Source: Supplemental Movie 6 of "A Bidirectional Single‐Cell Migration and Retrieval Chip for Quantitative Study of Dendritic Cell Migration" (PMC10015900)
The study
The authors build a microfluidic chip to follow single cells as they meet confined channels, mainly with human dendritic cells. They also report a preliminary test in a breast cancer cell line, MDA-MB-231-BR, in microfluidic constrictions, with the nuclear-envelope-repair genes CHMP7 and/or BANF1 silenced or not.

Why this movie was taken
The main text does not describe it. The device and recording differ from the 12 h dendritic cell assays, so it probably belongs to the cancer cell test, but this is not certain, and whether these cells are control or silenced is not stated. Red fluorescence marks the cells (the dendritic cells were stained with CellTracker Red; the dye here is not stated) and is overlaid on transmitted light. Single panel: cells are loaded in the left compartment, and parallel horizontal channels with repeated narrowings run to the right compartment. The printed clock runs from 0 to 1200 min over 121 frames, about 10 min apart. No scale bar.

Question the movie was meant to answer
How do the cells behave over time when faced with narrow channels containing constrictions?

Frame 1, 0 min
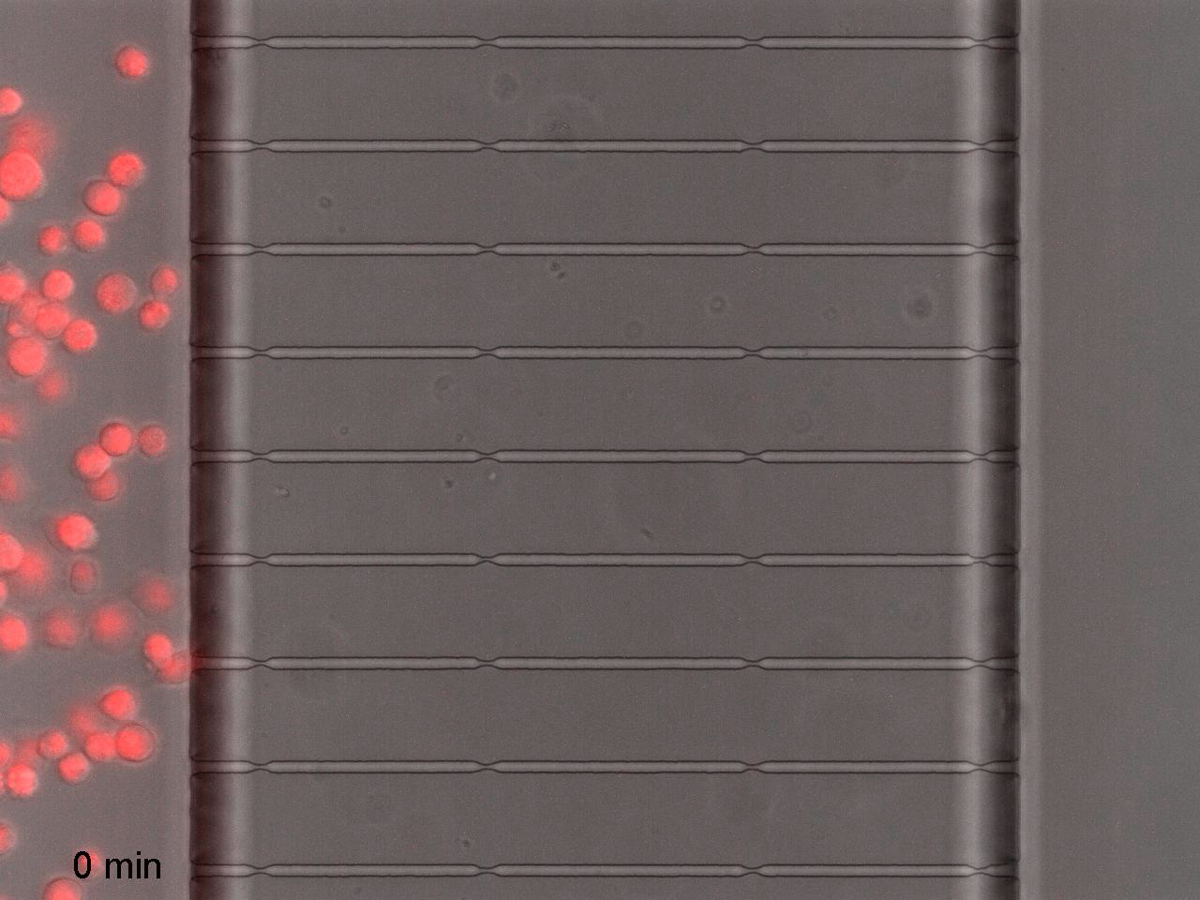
These cells, probably MDA-MB-231-BR breast cancer cells, have just been loaded beside a barrier that they can cross only by deforming. Each channel is roughly a third to a half as wide as a typical rounded cell, and each has four still tighter necks along its length. To migrate, a cell must adhere, polarise and push a protrusion into the channel by actin polymerisation, while actomyosin contraction brings up the rear. Cytoplasm flows through a small gap fairly easily. The nucleus, the largest and stiffest organelle, usually sets the limit, and in other confined cells squeezing it can rupture its envelope. BANF1 and the ESCRT-III-linked protein CHMP7 help reseal such ruptures, which is probably why constrictions were chosen, though the dye here does not report nuclear integrity and these cells may be controls or silenced.

At 0 min almost no cell has begun to migrate. Nearly all are smooth spheres without protrusions, and some lie out of focus above or below others, so they are probably still settling and have not spread. Their diameters vary, so they will not all face the same degree of squeezing. One cell at a channel mouth, probably carried there by loading, already has a short tongue of cytoplasm inside, nearly one cell diameter long. The other channels and the far compartment are empty.

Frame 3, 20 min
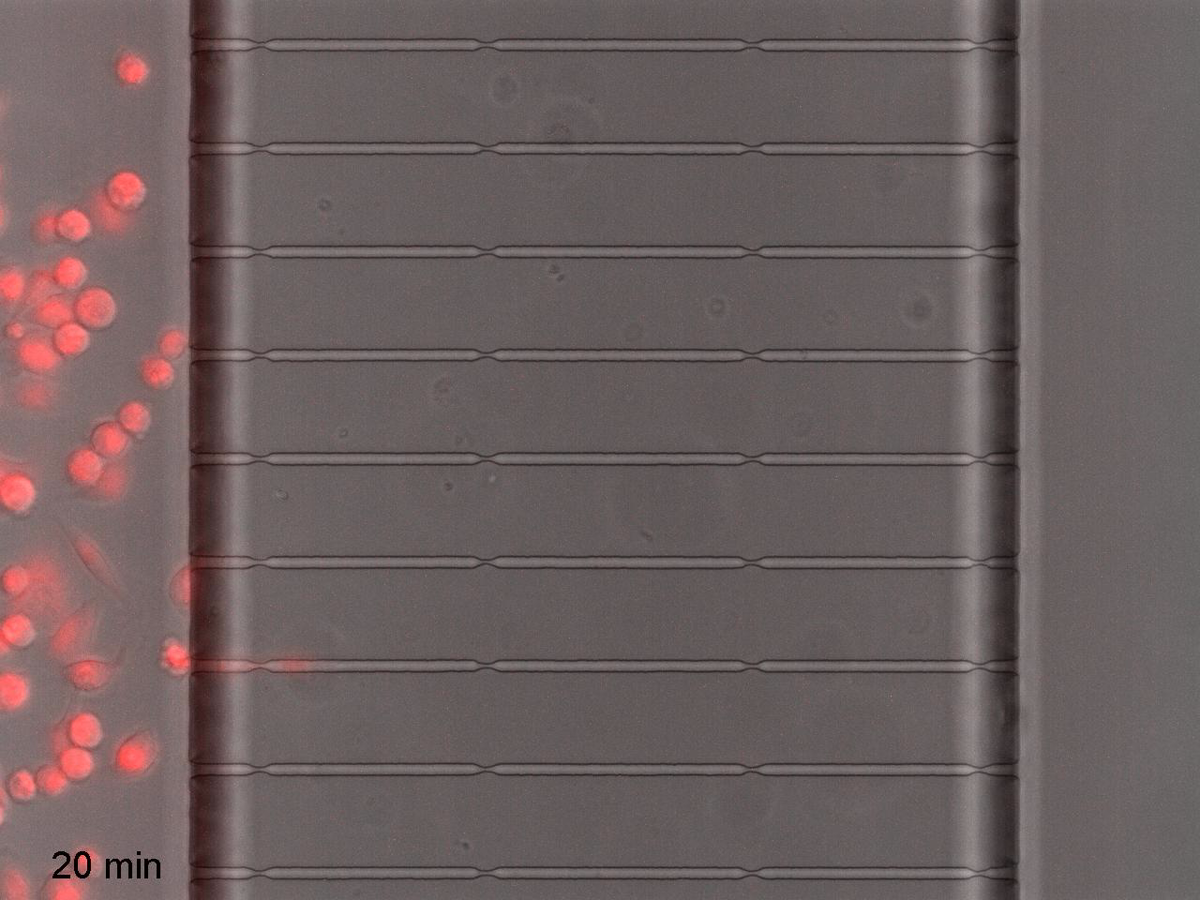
One cell has squeezed into a channel and carried much of its body through the first neck, so that neck does not stop every cell. It is the cell whose tongue was inside the mouth at 0 min. It spanned the neck by 10 min and still does, with a brighter part beyond and a fainter trail behind. The brighter part probably holds most of the cytoplasm and perhaps the nucleus, which the dye cannot confirm. Moving roughly three cell diameters in 20 min is quick for a breast cancer cell, so actomyosin-driven migration may be helped by residual loading flow.

A follower at the same mouth has become knobbly, which suggests blebbing from a contractile cortex or early damage. In the neighbouring channel, faint cytoplasm has just entered the mouth from a cell at the wall. Several cells in the loading compartment have elongated into spindles, so they are adhering and polarising, while most remain round.

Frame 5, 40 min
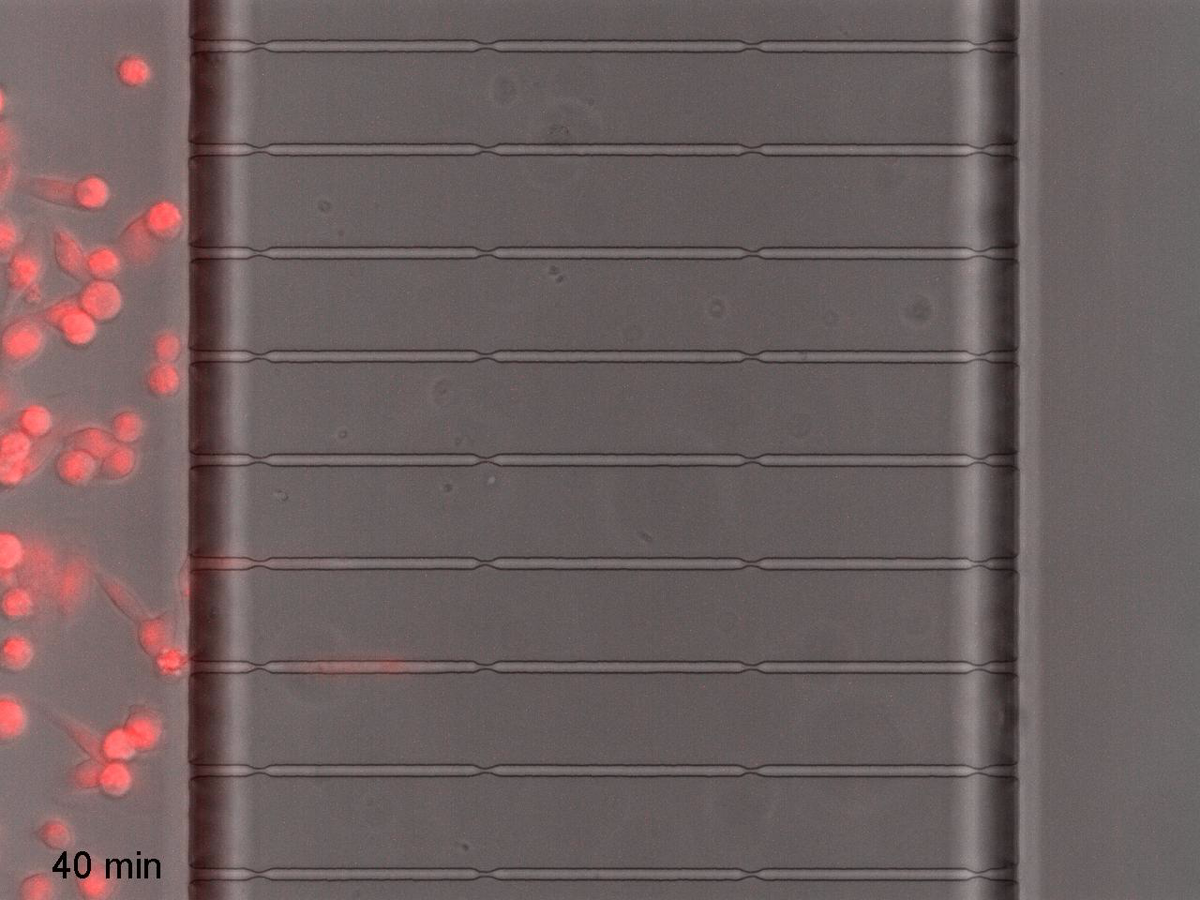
The lead cell has freed its rear from the first neck, so its whole body, nucleus included, has passed a constriction without visibly stalling. Its front advanced at a fairly even pace, nearly three cell diameters in 20 min, while its rear left the mouth and cleared the neck. That coordination suggests continuing front extension and actomyosin-driven retraction. Residual flow now looks a weaker explanation, because the speed persists and cells in the loading compartment shift in different directions.

The second cell is feeding itself into the neighbouring channel. Its body outside has shrunk to a sliver at the wall, while faint cytoplasm extends through the first neck.

The knobbly follower remains outside, so persistent blebbing or damage may be preventing entry, and an elongated neighbour now abuts it. More loaded cells trail long processes, showing that adhesion and polarisation are spreading.

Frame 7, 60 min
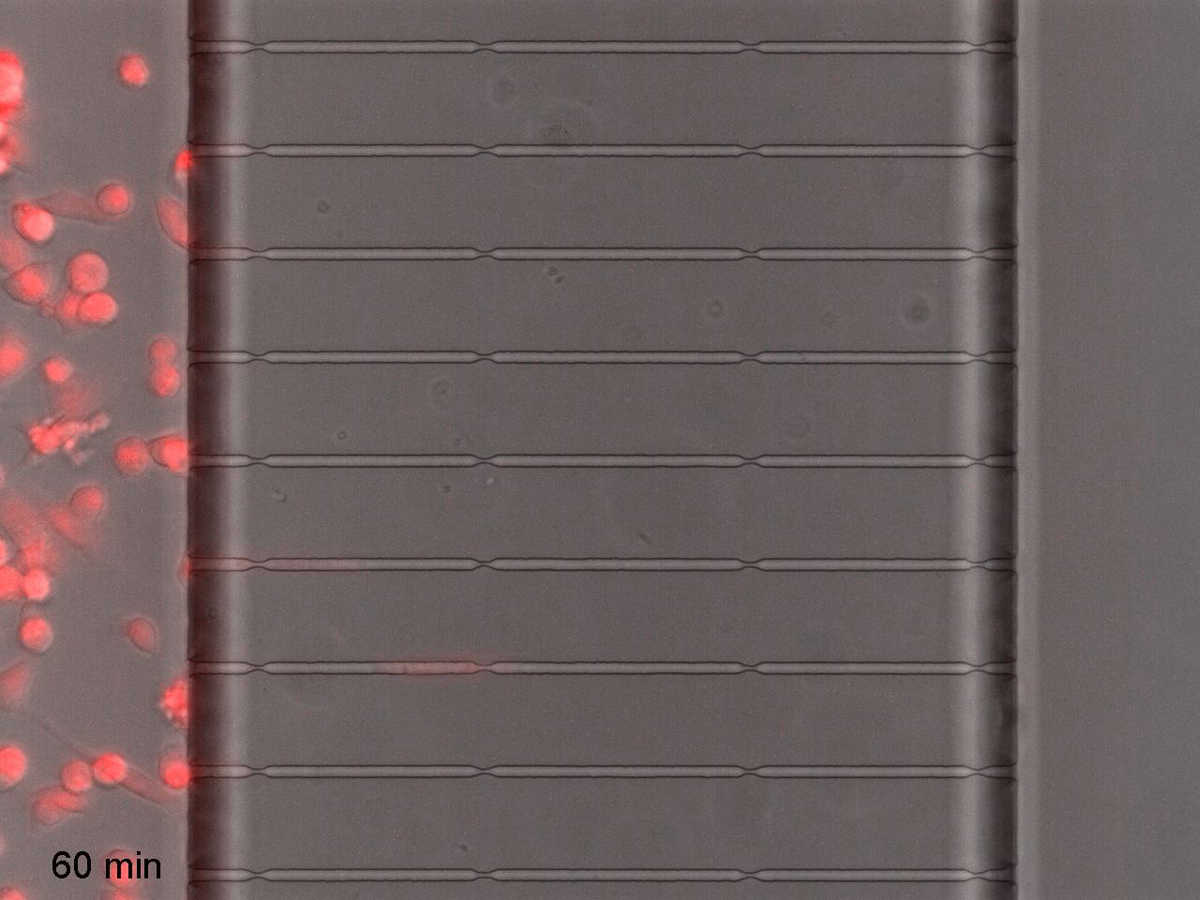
The lead cell has brought its main body up to the second neck and pushed a thin, faint front through it. It did not slow on arrival: its front advanced a little over one cell diameter in each 10 min, much as before, while the rear kept pace. This fits actin extending the front while contraction brings up the bulk, and it means that meeting the neck has not yet cost this cell measurable time.

The second cell has barely progressed. Its leading cytoplasm lies only slightly deeper past the first neck and a sliver persists outside, so extending a process does not guarantee that the body follows quickly.

More cells are probing entrances. Rounded cells now abut two empty mouths, another has shrunk to a small remnant at a third, probably feeding in, and an elongated neighbour reaches along the wall.

The knobbly follower has shifted off its mouth and is more heavily blebbed. Deeper in the compartment, another cell has become a ragged cluster of blebs, suggesting apoptosis, which this dye cannot confirm.

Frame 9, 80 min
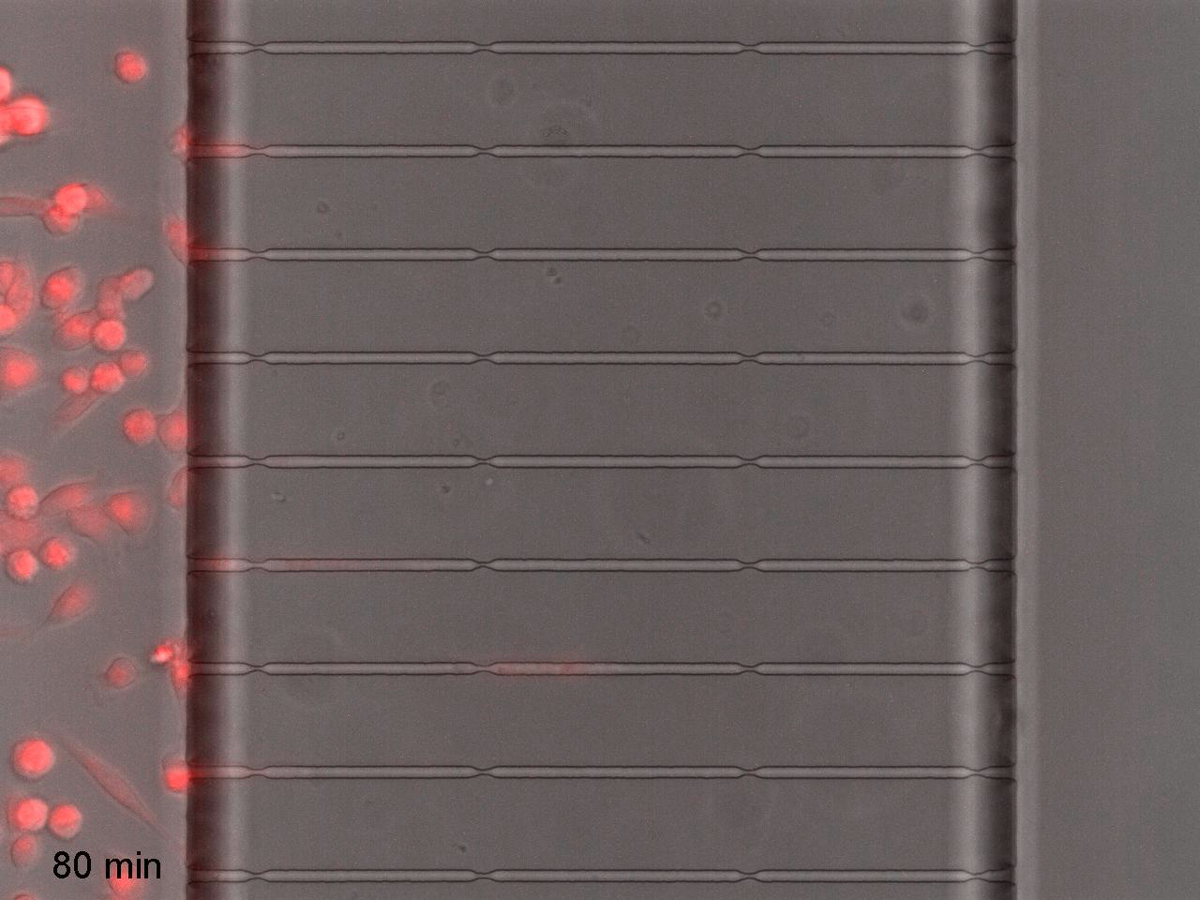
The lead cell has carried its whole bright body through the second neck, briefly becoming an hourglass with bright lobes on both sides, and left only a faint tail. Its rear advanced about as fast as its front, as expected if actomyosin contraction drives bulky contents through while the front keeps extending. Its pace through the neck matches its pace before it, so this squeeze hardly delayed it.

The second cell has drawn its last sliver inside, but its brightest portion sits before the first neck while its front, beyond it, has advanced little more than one cell diameter. A nucleus held at the neck could explain this, though weak traction could too.

Entry is spreading: the elongated neighbour at the wall and the remnant have moved brighter cytoplasm into their channels, and a rounded cell has threaded a thin process through another first neck.

The knobbly follower looks broken into clumps, favouring damage. Elsewhere the ragged cluster is no longer distinguishable, and another cell, blebbed at 70 min, is smooth again, so blebbing alone does not establish the apoptosis I suggested.

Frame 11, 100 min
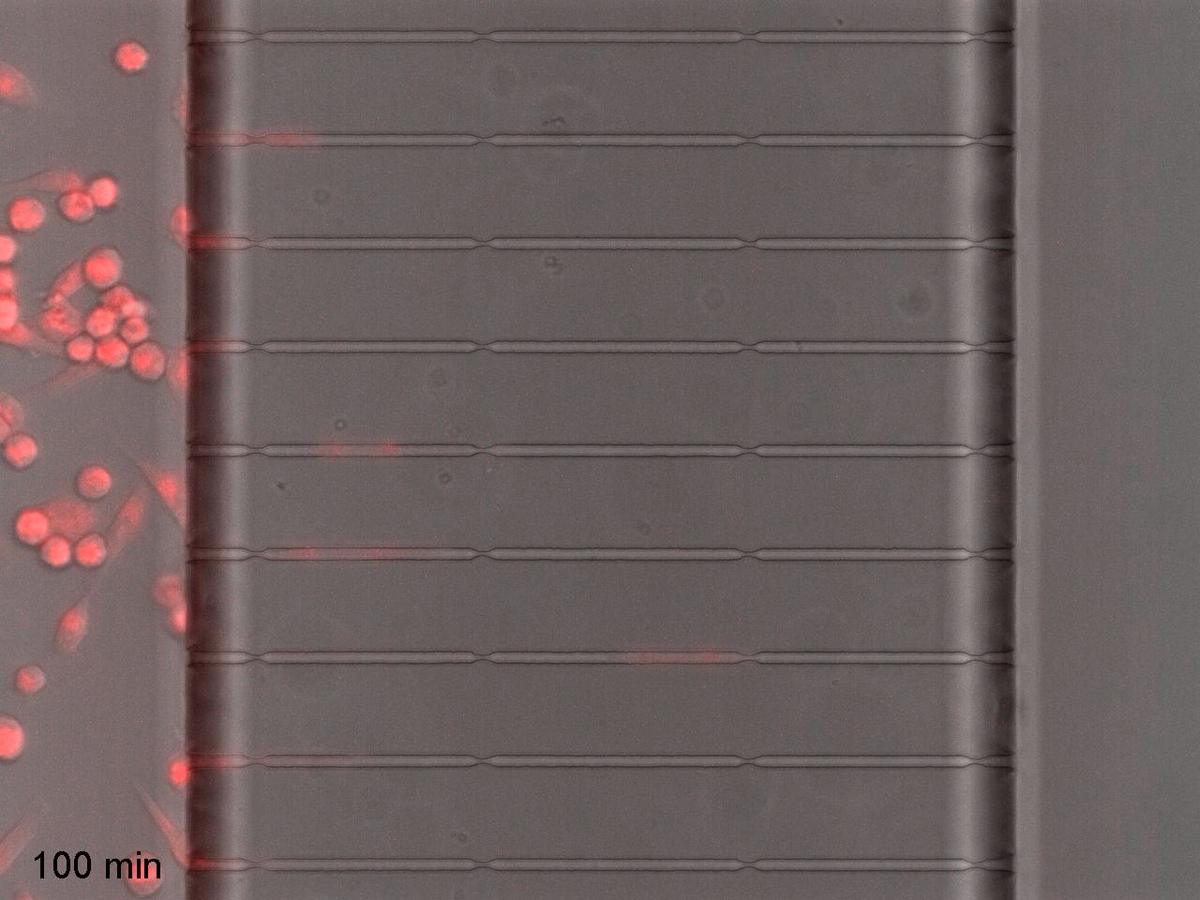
The second cell has broken free of the first neck, showing that its hold was temporary. At 90 min its bright cytoplasm still sat on both sides; by 100 min its whole body lay beyond. A nucleus that finally slipped through could explain this release, but so could regained traction. Another cell, which lay flattened against the wall beside its mouth at 80 min (the wall-hugging cell from here on), needed no such pause: it spanned the same kind of neck at 90 min and has now cleared it entirely. Differences in nuclear size or stiffness, or in contractility, could underlie this spread.

The lead cell crossed the straight segment faster in the second 10 min and has reached the third neck.

Elsewhere a cell straddles its first neck with bright cytoplasm on both sides. Another keeps lengthening its process while its round body stays outside, so protrusion still outruns bulk transport. Two further cells are entering, one of them a spindle-shaped cell that had been pointing at its mouth.

Where the clumped follower was, two smoother bodies now lie along the wall; if they include it, I overstated its damage.

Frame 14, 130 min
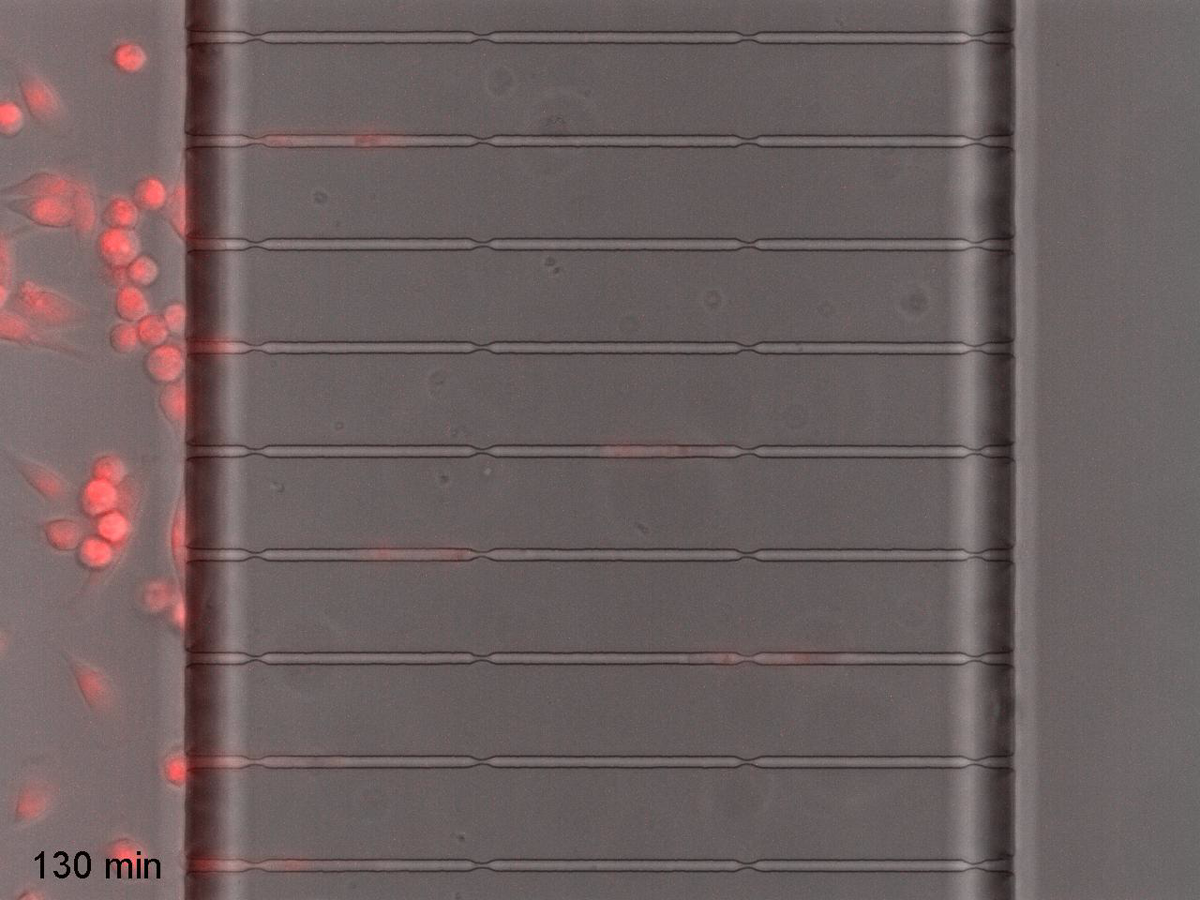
The necks do not set one common pace, which points to differences between cells rather than a fixed barrier. The wall-hugging cell spanned its second neck at 110 min, cleared it by 120 min, then ran most of the next segment. The second cell, delayed at its first neck, is moving again: its rear advanced about three cell diameters, and a faint front now passes the second neck. The lead cell has become an hourglass at the third neck: bright lobes flanked it at 120 min, and a smaller rear lobe remains at 130 min. Its front slowed to about one cell diameter per 10 min after covering about three in the 10 min before 100 min. A resisting nucleus could explain this slower squeeze, but its position is unlabelled.

Entry is also reversible: one channel's cytoplasm has drawn back from the first neck while its cell spreads along the wall. Next to it, another signal faded, then brightened as a rounded cell shrank at the mouth, probably feeding in.

The cell I described straddling its first neck now shows two bright lobes joined by continuous fainter dye, so it is probably one long cell, though two touching cells are not excluded. The cell with the long process remains outside.

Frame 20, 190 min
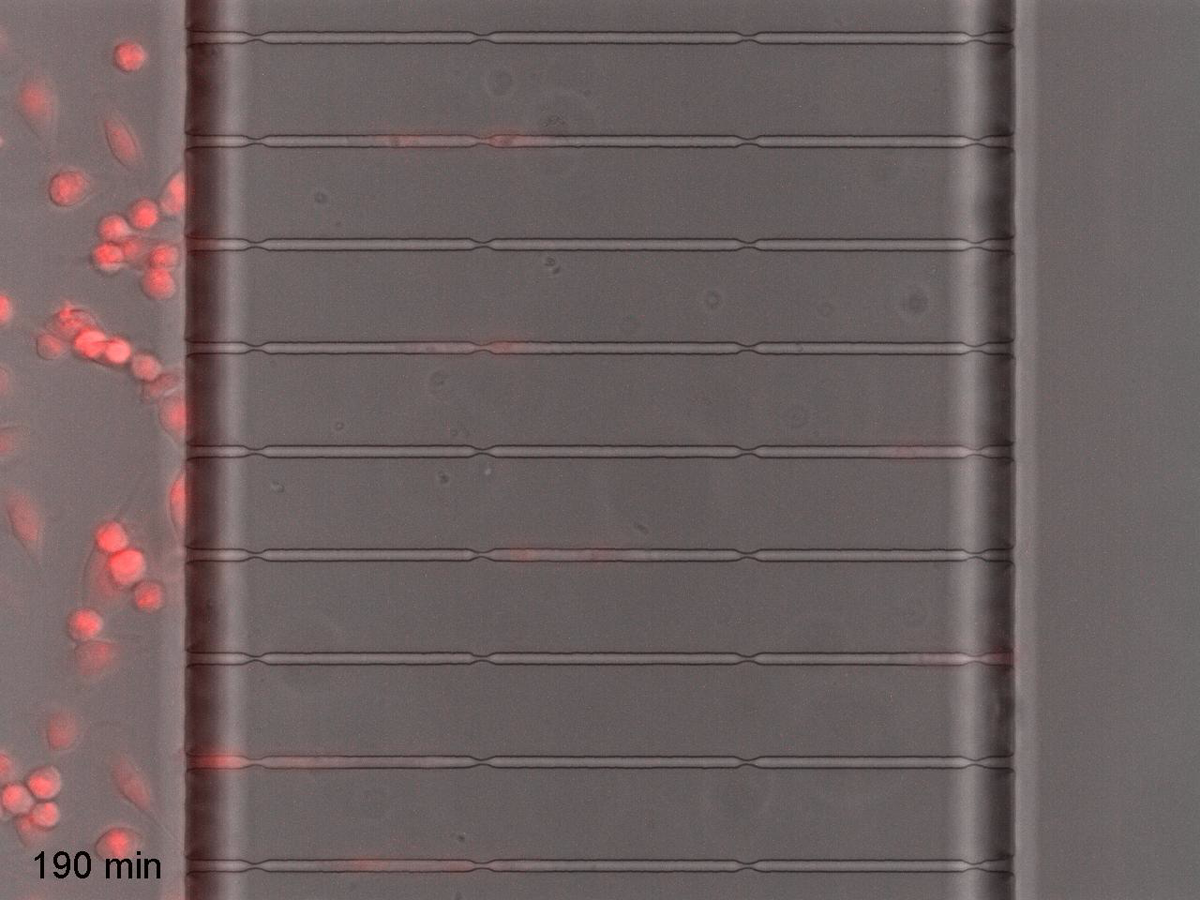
Several cells now carry their bodies through successive necks, so repeated squeezing has not stopped the leaders. The lead cell cleared the third neck by 140 min, slowed as it reached the fourth, and now straddles it, its thin front at the exit but nothing yet in the far compartment. The wall-hugging cell crossed its third neck between about 130 and 160 min and is nearing the fourth. The second cell spent roughly 30 min with bright cytoplasm on both sides of its second neck before clearing it. It crosses the neck at about the same low speed as the straight segments, under one cell diameter per 10 min, so generally weak traction or contractility fits better than a nucleus caught at the neck.

The cell with the long process has finally pulled its round body into the mouth, where it sits compressed before the first neck. Actomyosin contraction probably brought that bulk in, well after protrusion had opened the route.

A later entrant went from mouth to second neck within the hour. The two-lobed cell now flanks its second neck with its lobes at nearly constant spacing, as expected of one stretched cell.

